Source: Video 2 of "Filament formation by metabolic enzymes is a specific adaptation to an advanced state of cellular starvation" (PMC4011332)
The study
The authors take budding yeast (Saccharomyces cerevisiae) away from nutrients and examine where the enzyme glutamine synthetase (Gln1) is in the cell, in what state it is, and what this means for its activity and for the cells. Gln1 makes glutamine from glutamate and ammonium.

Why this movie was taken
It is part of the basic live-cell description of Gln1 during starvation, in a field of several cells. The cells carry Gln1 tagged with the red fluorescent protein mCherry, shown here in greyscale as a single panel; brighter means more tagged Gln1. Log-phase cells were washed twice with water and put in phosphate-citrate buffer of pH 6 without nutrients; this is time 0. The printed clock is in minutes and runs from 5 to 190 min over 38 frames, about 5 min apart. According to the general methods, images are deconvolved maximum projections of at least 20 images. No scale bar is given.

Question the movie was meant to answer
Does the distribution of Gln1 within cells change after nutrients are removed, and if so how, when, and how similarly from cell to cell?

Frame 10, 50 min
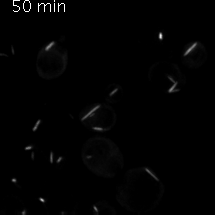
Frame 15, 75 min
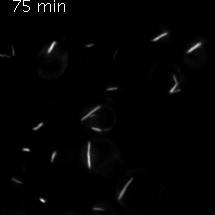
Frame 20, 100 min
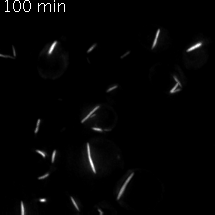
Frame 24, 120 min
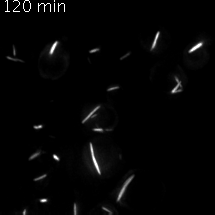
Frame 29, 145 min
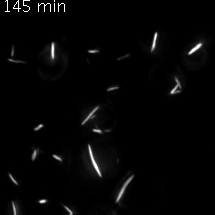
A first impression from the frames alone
A young Gln1 rod travels one way around the cell edge, then parks for about two hours. Seen: the rod appears on one side of the cell at 40-45 min, lies at the top by 50-60 min and on the opposite side by 75 min. It passes through the intermediate positions in order, roughly half the circumference in 30 min, while it lengthens. From about 75-80 min to 190 min it stays on that side with only small swings. The notes mention the sweep but not its single direction or the lasting arrest. Known from other work: starved, acidified yeast cytoplasm can become less fluid. Inference: the arrest may mark the rod reaching a length that jams between vacuole and cortex, a stiffening cytoplasm, or capture at a site. The one-way path could reflect slow flow around the vacuole, chance, or a rolling cell.

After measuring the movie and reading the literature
Young enzyme rod circles cell, then settles
In one starved yeast cell, a newly formed rod of the enzyme Gln1 went half way round the cell edge in about 35 minutes and then stayed for nearly two hours in a crescent of cytoplasm that was there before it; most neighbouring rods also calmed down with age, but no other rod made such a trip and there was no common direction.

The first reader's description is right for one rod. In the large late cell at the bottom of the field a Gln1 rod appears on the right at 40-45 min, reaches the top at 55 and the left at 75-80: 195 degrees in 35 min, all seven steps from 45 min in one sense. It then stays within 170-186 degrees until 190 min. The cell does not roll in the plane: with the rod masked, the dim rim keeps its orientation to within 4 degrees. Tilt out of the plane cannot be tested, and identity across a 22 px step is inferred.

The one-way element does not generalise. Of 11 rods in the field, early net turning is positive in 4, zero in 1 and negative in 6; the target's run has p 0.008 alone but 0.08 after picking the best of 11. Video 1, the only other formation movie, shows reversals.

The stop has a wider counterpart. In 10 of 11 rods the median step is smaller after 40 min of rod age. Step size falls with the rod's own age when starvation time is held (-0.39, bootstrap -0.57 to -0.15), but not with starvation time when age is held (+0.18), with or without the target. This speaks against a cell-wide stiffening clock as the main cause, as does Video 1's long rod, still swinging at 135-190 min. Growth in length rises with age and cannot be separated cleanly: within rods, step falls with length in 10 of 11, yet not at a given age. The target moved fast at the length at which it stopped, so a sharp jamming length is unlikely.

The resting place is a thick cytoplasmic crescent present before the rod. I first took this as a general rule. The test went against it: final sites are above the cell median in 6 of 6 cells, but rods moved to richer sites in only 2 of 6 and to poorer ones in 4. For the target alone, passive movement round the probable vacuole into the roomiest pocket is my best reading, at 45 percent; no vacuole marker or 3D exists, so mechanism is untested.

The source paper uses Video 2 only for variable onset, and the figures opened say nothing of movement. The nearest paper measured diffusion of other enzyme filaments in starved yeast for 10 min. What is left as new is modest: calming with rod age in one movie, and one half-circle trip.

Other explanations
1. Slowing with growth in length (0.18). For: within rods, step falls with length in 10 of 11 (rho -0.28 to -0.71; left126 +0.20), and turning falls with length at given age (-0.29). Against: step does not fall with length at given age (+0.14) and pooled -0.05; target moved fast at 22-26 px and stopped at about that length. A sharp jamming length is unlikely; gradual slowing is not excluded because length and age rise together. 
2. Cytoplasm stiffening with starvation time (0.15). For: known in energy-depleted yeast (PMC4850707, PMC4811765); raw step-clock correlation -0.42. Against: no clock effect once age is allowed for; Video 1's rod swings 98, 17, 81, 34 deg at 135-190 min; lower-left rods still turn at 165-190 min, though their cells have no visible outline and may move. 
3. Capture at a site (0.10). Untested; no marker. 
4. Directed transport or flow (0.05). For: target's eight turns all one sign, sign-flip p 0.008. Against: p 0.08 after choosing the best of 11; net early turn positive in 4 (target included), zero in 1, negative in 6; one other rod (top55, p 0.047, opposite sense) is persistent. 
5. Successive different rods (0.03): one rod per frame, rising signal. 
6. Cell rolling (0.02): excluded in the plane; tilt out of the plane untested.

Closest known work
Nearest: PMC4885114 (opened): diffusion of six other enzyme filaments in stationary yeast, 10 min at 1.29 s per frame, with fast and slow Glt1 examples. Same: enzyme filaments in starved yeast diffuse to different extents. Differs: no Gln1, no following from birth to rest, no link to rod age. Left as new: calming with rod age rather than starvation clock (10 of 11 rods, one movie), and one half-circle trip.
PMC4850707 (passages): acid, energy-depleted cytoplasm becomes solid-like; tracers slow. No Gln1 rod tracking in passages read.
PMC4811765 (passages): glucose starvation slows chromatin and mRNPs; vacuole share rises from 0.25 to 0.40. No rods tracked.
PMC12934586 (passages): CTP synthase associated with yeast vacuoles; different enzyme.
PMC4011332: source, passages and figures.

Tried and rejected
My first version said rods end in the widest pocket in general; birth against final site contradicts this in 4 of 6 cells, so it is narrowed to the target. My first version also dismissed length; within-rod correlations are negative in 10 of 11 and the pooled turning-length correlation is -0.37, so gradual slowing with length is restored as a rival. Per-frame outline fitting failed after frame 16. Automatic linking is not used for claims. The unmasked rim fit (344-356 deg) was contaminated by the rod and is replaced by the masked fit. Videos 3-5 were rejected as tests. Age, clock and length are strongly linked, points within a rod are not independent, and dim young rods are located less well; with brightness held, age still gives -0.37.

